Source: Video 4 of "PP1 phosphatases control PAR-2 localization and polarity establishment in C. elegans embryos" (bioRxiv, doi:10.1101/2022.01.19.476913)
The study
The authors ask whether the PP1 phosphatase catalytic subunits GSP-1 and GSP-2, which are 85% identical in amino acid sequence, have a role in the polarity of the one-cell C. elegans embryo. They deplete them by RNAi and film live embryos dissected from the treated worms.

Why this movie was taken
It compares depletion of each phosphatase alone with depletion of both. All embryos express GFP::PAR-2 (green), which reports where the polarity protein PAR-2 is, in the cytoplasm or at the cortex. There are five labelled panels. Top: ctrl(RNAi); ctrl(RNAi) with gsp-1(RNAi). Bottom: ctrl(RNAi) with gsp-2(RNAi); then two embryos with gsp-1 and gsp-2 RNAi together, labelled class I and class II, the authors' two groups for this treatment. Double-stranded RNA was injected into the mothers 18-20 h earlier. Fluorescence images are at the embryo midplane, one every 10 s, starting in the early polarity establishment phase and covering the first division. Anterior is left, posterior right. Scale bar 5 µm. No clock is printed.

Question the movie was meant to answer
Where is PAR-2 in the embryo over time, and does this differ between the treatments?

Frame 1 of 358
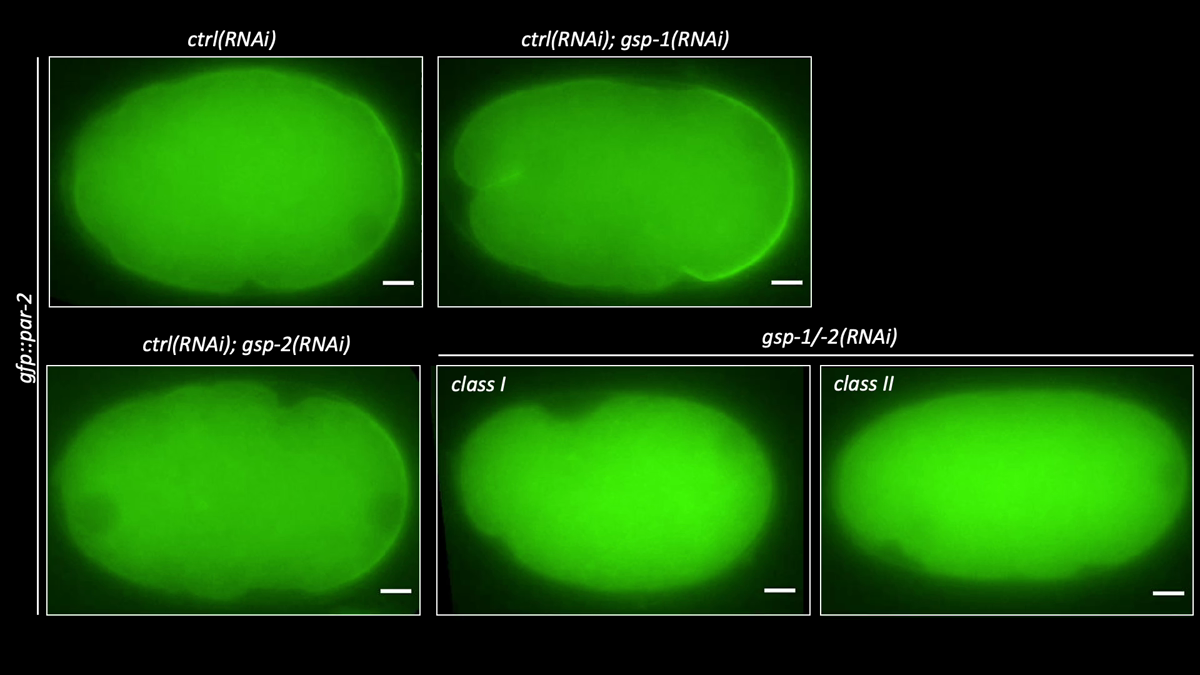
The one-cell worm embryo is setting up its head-to-tail axis by sorting PAR proteins into two cortical domains. In work on normal embryos, the sperm centrosome marks the posterior, and actomyosin flows carry the anterior PARs, including the kinase PKC-3, forward. PKC-3 phosphorylates PAR-2 and lowers its affinity for membrane lipids (PMC3785961), so PAR-2 loads where PKC-3 activity is low and then helps hold that territory. A phosphatase could oppose this phosphorylation; the experiment asks whether the PP1 subunits GSP-1 and GSP-2 are needed, and whether one can cover for the other.

PAR-2 is already loading on the posterior cortex in the control and both single depletions: a thin, faint crescent in control and gsp-2(RNAi), and a stronger, sharply bounded cap in gsp-1(RNAi), which may simply be further along. The gsp-1(RNAi) embryo also has a deep fold of membrane at its anterior pole whose inner end carries PAR-2. This may be a patch left near the polar body or doubled membrane, and need not come from the depletion. In gsp-2(RNAi), round areas excluding PAR-2 near both poles are probably the two pronuclei, still apart. Both double-depleted embryos keep PAR-2 in a bright cytoplasm with no clear cortical crescent. Class I nevertheless has a deep indentation about a third of the way back from its anterior end, so its cortex can still deform, probably by actomyosin contraction. One frame cannot separate failed PAR-2 loading from a younger stage.

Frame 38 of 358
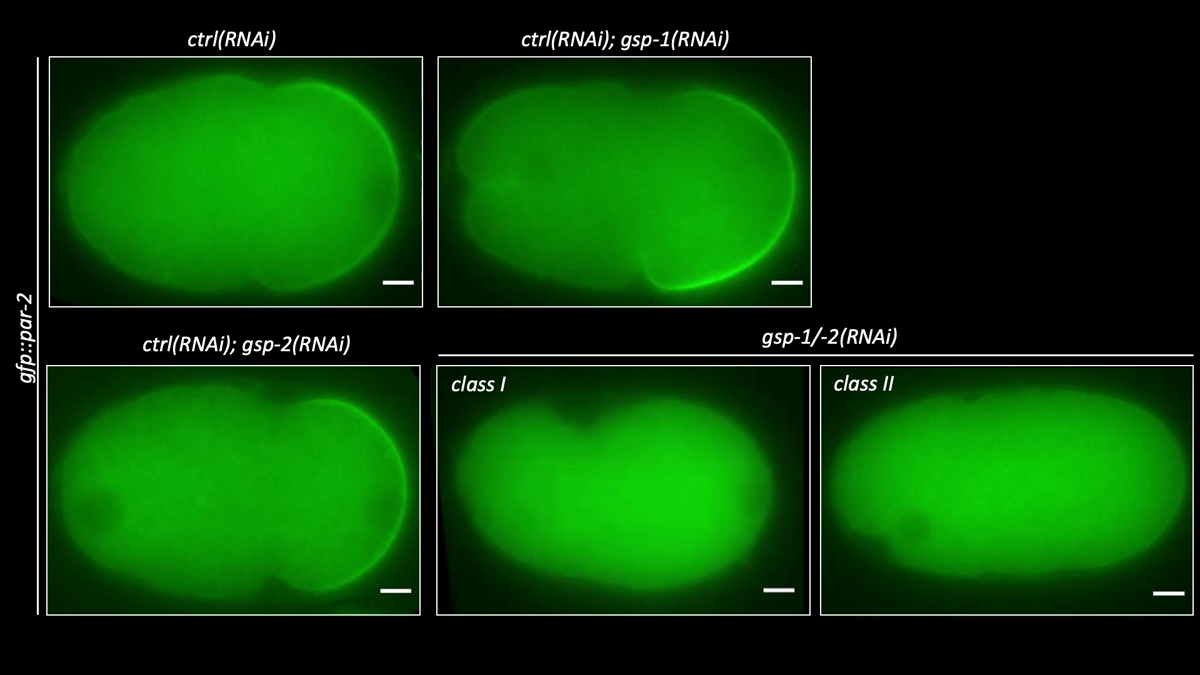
Polarity establishment is advancing in the control and both single depletions: PAR-2 keeps loading onto the posterior cortex, and the domain edge moves toward the middle. The faint crescents of control and gsp-2(RNAi) have strengthened into continuous caps, each ending near a constriction that is probably the pseudocleavage furrow, where a contractile anterior cortex meets a relaxed posterior one. In gsp-1(RNAi) the cap's edge advances along one side, so this embryo was ahead but still expanding its domain. Either subunit alone therefore seems able to support PAR-2 loading, if depletion was effective.

Both double-depleted embryos still lack a clear PAR-2 crescent. A probable pronucleus is now distinct near the posterior pole in class I and toward the anterior in class II, and class I's indentation has deepened. Youth alone is thus a less likely explanation, and class I's contractile cortex is clearly active without visible PAR-2 loading. Cytoplasmic signal dims in all five embryos, probably from bleaching or display, so it does not measure PAR-2 movement to the cortex.

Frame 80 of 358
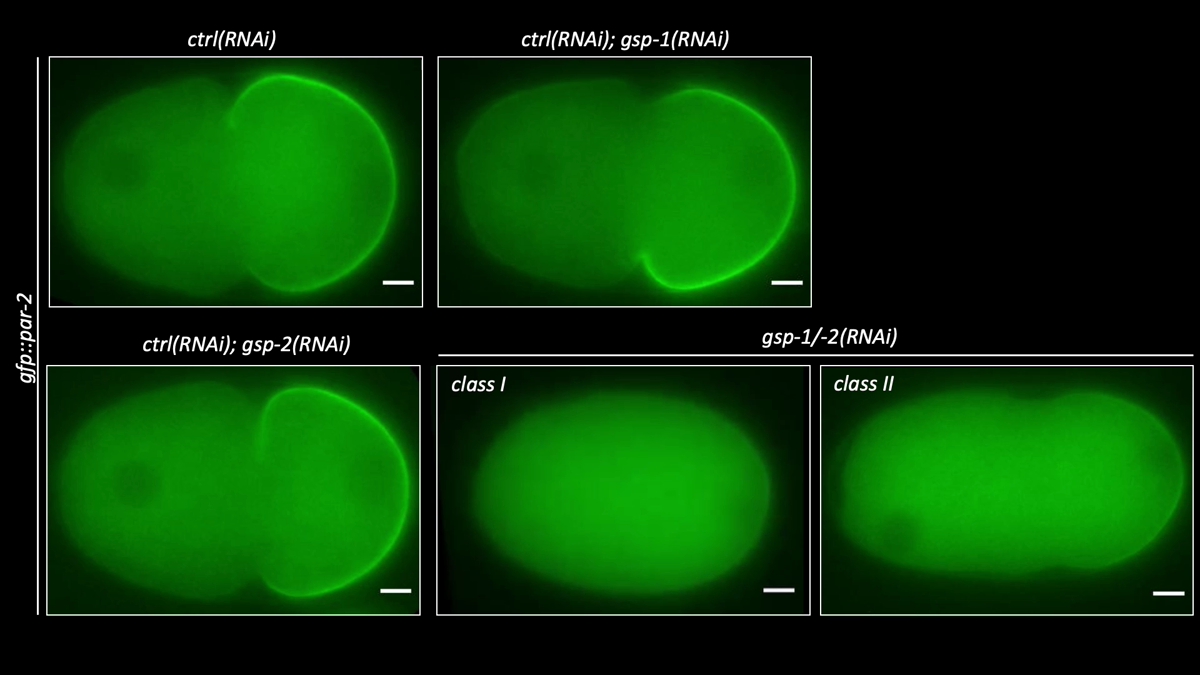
The control and both single depletions are consolidating a posterior PAR-2 domain: cortical signal strengthens and now reaches into the pseudocleavage furrow, most clearly on one flank in each embryo. The domain's edge and the contractile boundary thus coincide, as expected if flow has cleared anterior PARs from the posterior cortex. Their posterior halves also look brighter inside, at least partly because of out-of-focus cortical PAR-2. The anterior pronucleus, now visible in all three, moves inward in gsp-2(RNAi). In gsp-1(RNAi) the anterior fold flattens about halfway through and its PAR-2 patch goes with it, leaving a single posterior domain.

Class I instead loses its indentation after holding it for about half the interval, and becomes smooth without a PAR-2 crescent, while its probable pronucleus still sits near the posterior pole. Its contractility probably relaxed, so its cortex changed state without PAR-2 loading, which weakens simple youth further, although the embryos are not synchronised. Class II develops a shallow constriction and, late in the interval, a first faint PAR-2 rim along one posterior flank beside a probable pronucleus. Loading there has begun, but later and more weakly than in the control, possibly reflecting residual phosphatase.

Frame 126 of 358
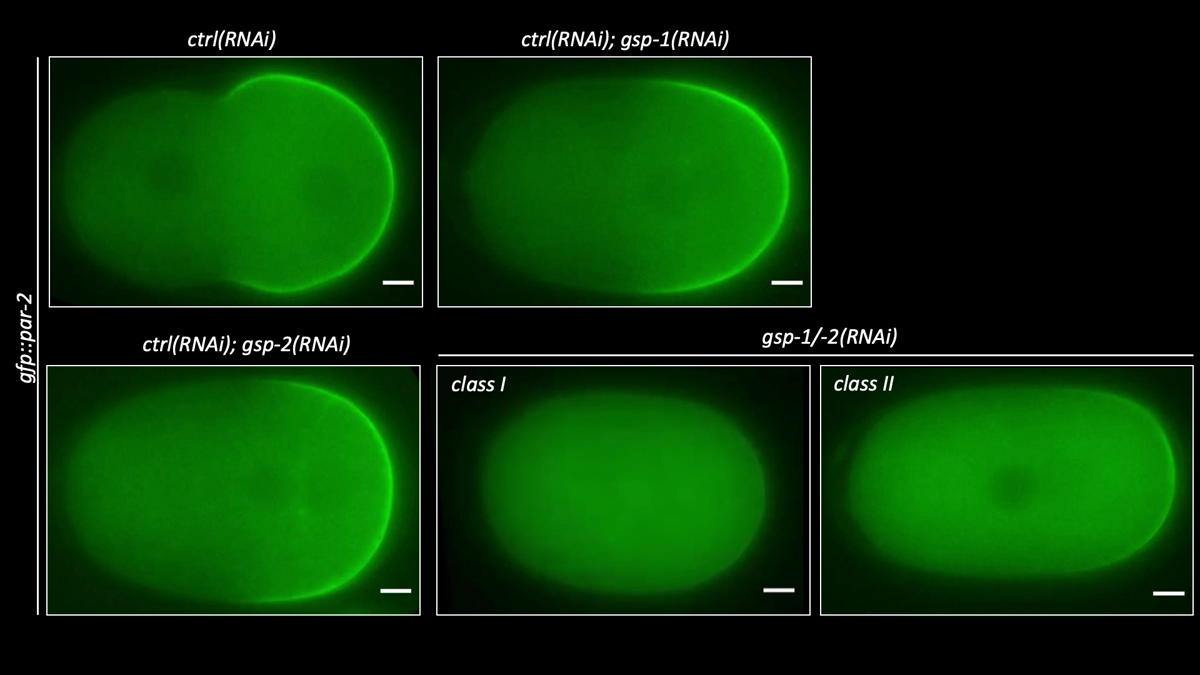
The single depletions are passing from polarity establishment to maintenance: the pseudocleavage furrow relaxes, first in gsp-2(RNAi) and then in gsp-1(RNAi), yet PAR-2 stays as a posterior cap on the smoothed cortex. The furrow is thus not needed to hold the domain; mutual exclusion with anterior PARs probably does so. In both, the anterior pronucleus travels to the posterior half and appears to meet its partner, probably drawn by sperm-centrosome microtubules. Control keeps a shallower furrow with pronuclei still apart, so it is probably just slower. In gsp-2(RNAi), PAR-2 streaks appear at the posterior cortex, then bright patches on opposite sides of the posterior pronucleus, where the two centrosomes would lie. These may be membrane pulled inward along microtubules or PAR-2 gathered near centrosomes; gsp-1(RNAi) shows smaller spots there.

Class II also loses its constriction, and its anterior pronucleus moves to mid-embryo while the posterior one leaves the pole and becomes indistinct. Meanwhile its posterior PAR-2 rim strengthens and spreads across the pole, until it is slightly brighter than the cytoplasm beneath. Loading is therefore both delayed and weak, and it gains while the embryo is moving its pronuclei. Class I still shows no PAR-2 domain and loses sight of its pronucleus early, leaving its stage uncertain.

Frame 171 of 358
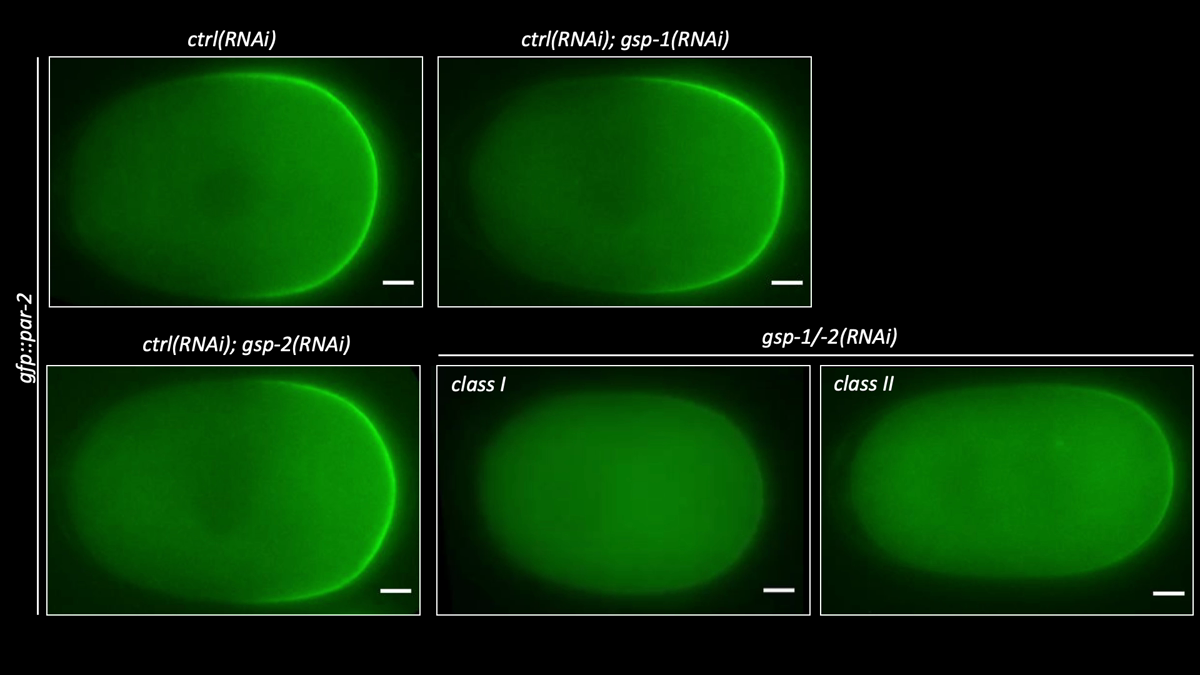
The control now joins the single depletions in polarity maintenance: its furrow relaxes within the first third of the interval, its pronuclei meet just behind mid-embryo, and its PAR-2 cap stays in place. This supports the earlier view that it was only slower. In all three, the PAR-2-excluding nuclear region moves to about mid-embryo, probably as microtubule pulling centres the joined pronuclei and their centrosomes. In the single depletions this region then broadens and blurs, probably as the nuclear envelopes break down and a spindle assembles. PAR-2 caps hold through this, so either subunit still appears sufficient for maintenance.

Class II's nucleus drifts slightly anterior, then fades into the cytoplasm. By the end, two diffuse PAR-2-poor zones about 13 µm apart lie in its place along the long axis. Envelope breakdown followed by a spindle with a pole at each side would produce this, and fits better than a nucleus leaving the focal plane, although no spindle is labelled. Its PAR-2 rim holds at the modest level it had reached, so probable mitotic entry neither raises nor removes it. Class I shows no convincing domain or nucleus, and its overall dimming is not evidence of PAR-2 relocation.

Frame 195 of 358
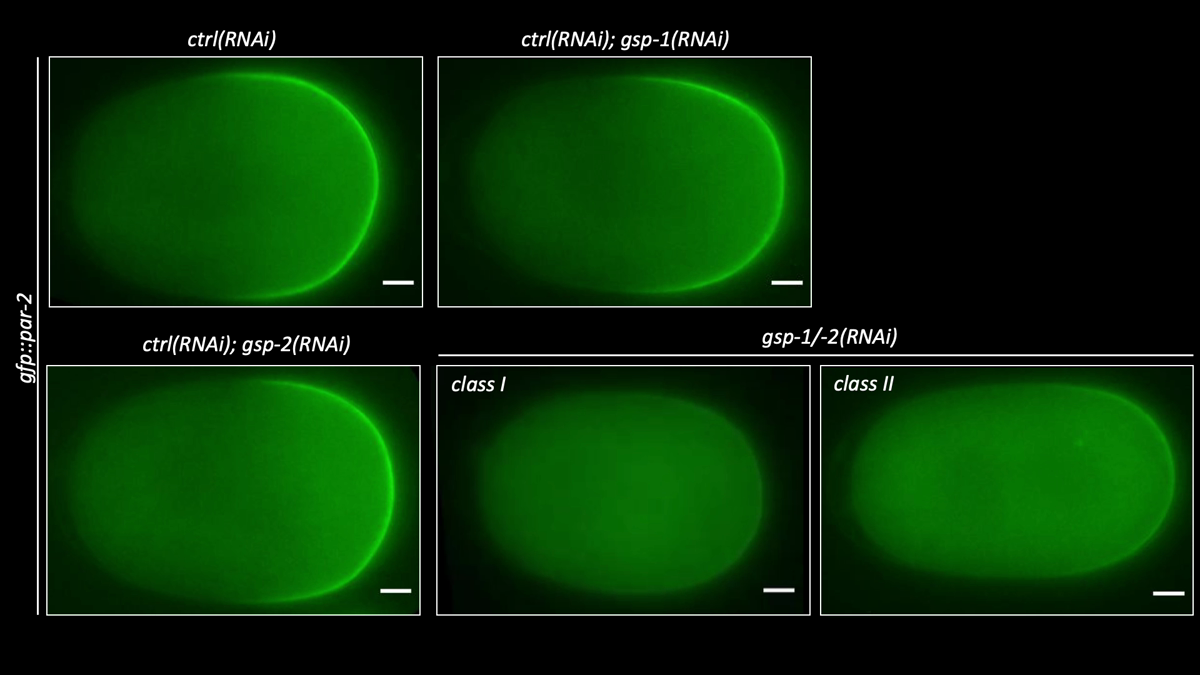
The control probably enters mitosis with its PAR-2 domain intact. Its PAR-2-excluding nuclear region stays visible at mid-embryo through the first half of the interval, then blends into the cytoplasm, as expected if the nuclear envelopes break down and PAR-2 mixes into the former nuclear space. The gsp-2(RNAi) nuclear region fades slightly earlier, so its probable breakdown was not finished in the previous frame. In both, and in gsp-1(RNAi), the posterior caps keep their extent and no furrow has formed. Polarity maintenance thus continues with either subunit depleted.

Class II keeps two diffuse PAR-2-poor zones along its axis, the deeper one just anterior to mid-embryo, and they lie slightly farther apart than before, about 14 µm. They probably mark the two ends of a spindle, so mitosis appears to be under way without a label to prove it. Its posterior PAR-2 rim is unchanged. Class I gains a trace of PAR-2 along its posterior edge, hardly above the dimming cytoplasm but absent from its anterior edge. Its loading defect still looks the stronger of the two.

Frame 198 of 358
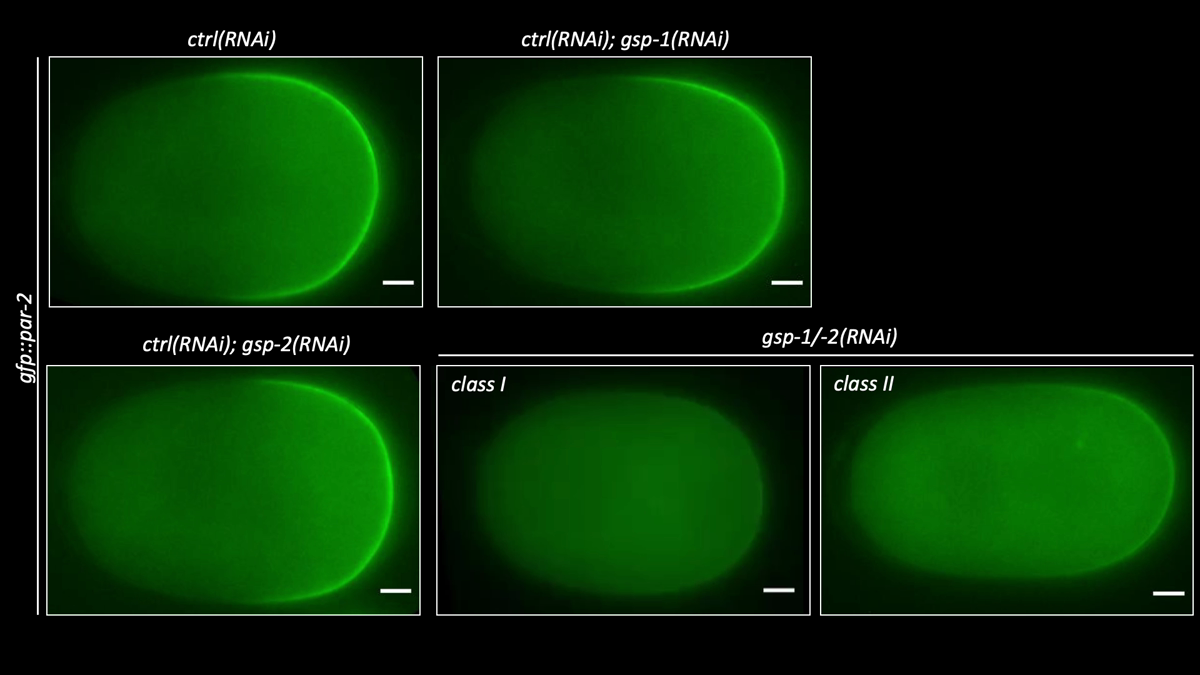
The system did not visibly change over this interval, which spans a single new image, about 10 s. The control and both single depletions keep their posterior PAR-2 caps at the same extent and with sharp edges, and none has begun a cleavage furrow. Nothing in the domain shifts from one image to the next, as expected if PAR-2 and the anterior PARs keep each other out while the embryo proceeds through probable mitosis.

The class I embryo dims by about a tenth in one step, but the space outside it dims too and no other embryo does. This is therefore a display or compression step and not PAR-2 breakdown or movement to the membrane. The trace along its posterior edge remains barely above the cytoplasm. Class II keeps its weak posterior rim and the PAR-2-poor zones that probably flank its spindle.

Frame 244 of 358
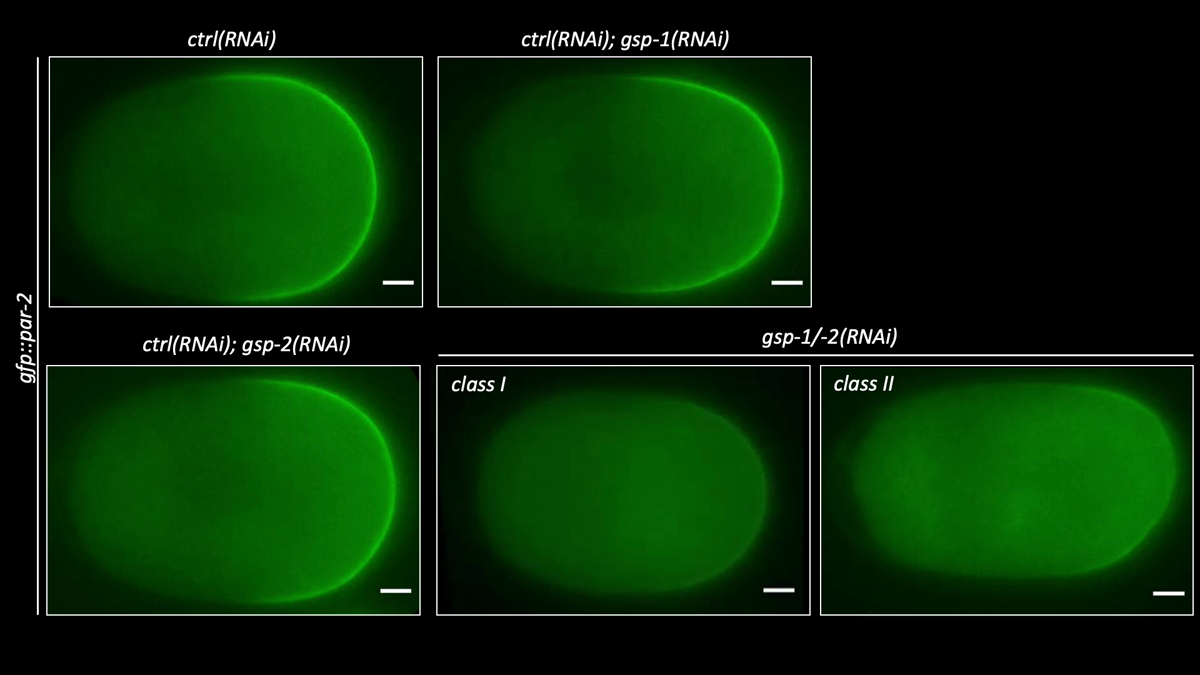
The control and both single depletions are still in polarity maintenance: their PAR-2 caps keep their extent, and no cleavage furrow has started. The gsp-1(RNAi) and, more faintly, gsp-2(RNAi) embryos show a diffuse PAR-2-poor area near mid-embryo. This is probably the spindle region, where the mitotic apparatus excludes some cytoplasm. In gsp-1(RNAi) the posterior flank flattens late in the interval while PAR-2 stays on it. Spindle pulling or early cortical contraction could do this, but the spindle is unlabelled.

Class I now builds a weak PAR-2 rim. It rises slowly over the posterior cortex until it about matches the cytoplasm beneath, while the anterior edge stays bare. Some loading is therefore possible in this embryo, but only long after the control formed its cap, and with no readable cell-cycle stage yet.

Class II's posterior rim peaks near mid-interval and then weakens. Its cytoplasm becomes patchy around the two PAR-2-poor zones, and its posterior outline turns lopsided late in the interval. Internal reorganisation and a deforming cortex fit mitotic progression. Both rims are posterior, so both embryos keep some polarity.

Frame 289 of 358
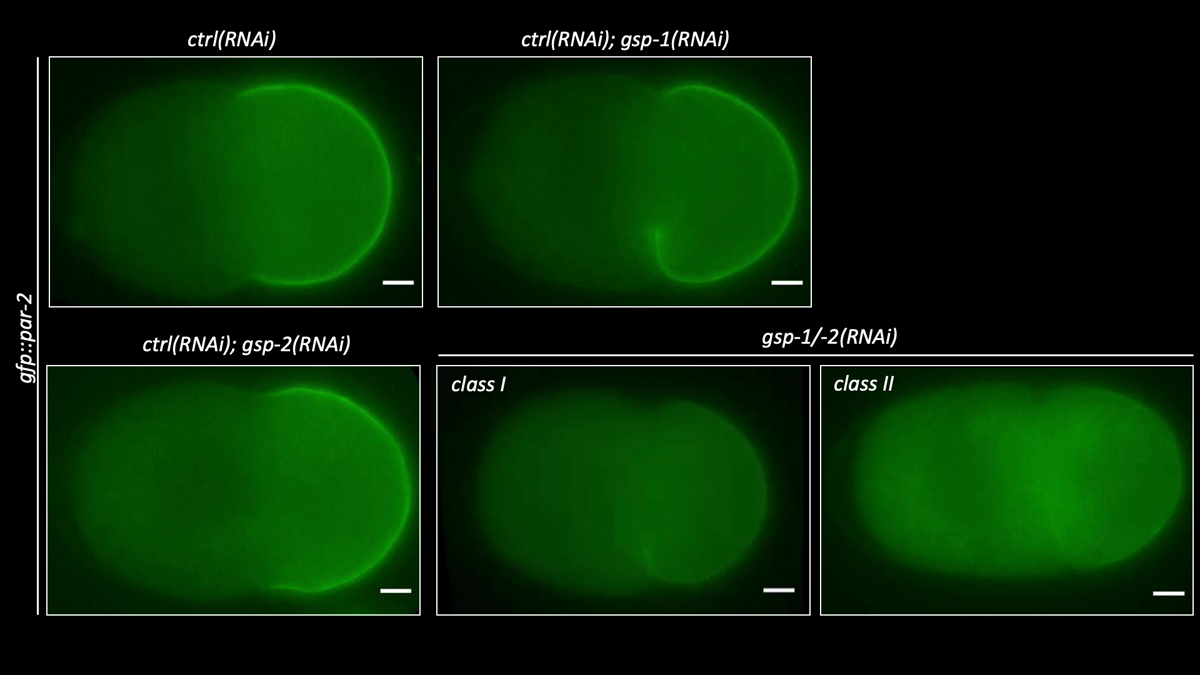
All five embryos now begin cytokinesis: an actomyosin ring, not labelled here, probably constricts where the anaphase spindle signals to the cortex. Class II indents first, mainly on one flank. Class I and gsp-1(RNAi) follow close together, class I with shallow notches on both flanks and gsp-1(RNAi) with a furrow that deepens steadily from one side, while control and gsp-2(RNAi) are only starting.

In the control and both single depletions, the furrow forms at the edge of the PAR-2 cap, so PAR-2 is being partitioned into the future posterior cell. In gsp-1(RNAi) it lines the membrane folding inward.

Class I at last reveals its stage: it reaches division with only a weak, late PAR-2 rim, which ends near its furrow. This rules out simple youth. A faint streak at its furrow may be PAR-2 or just folded membrane. In class II the two PAR-2-poor zones move apart from about 15 to 30 µm in roughly 90 s, the posterior one toward the pole, leaving bright cytoplasm at the cleavage site. This is probably anaphase spindle elongation. Its weak rim fades meanwhile, and its indentation becomes shallower but more even by the end. Both furrows look slightly posterior of mid-embryo, so some asymmetry remains.

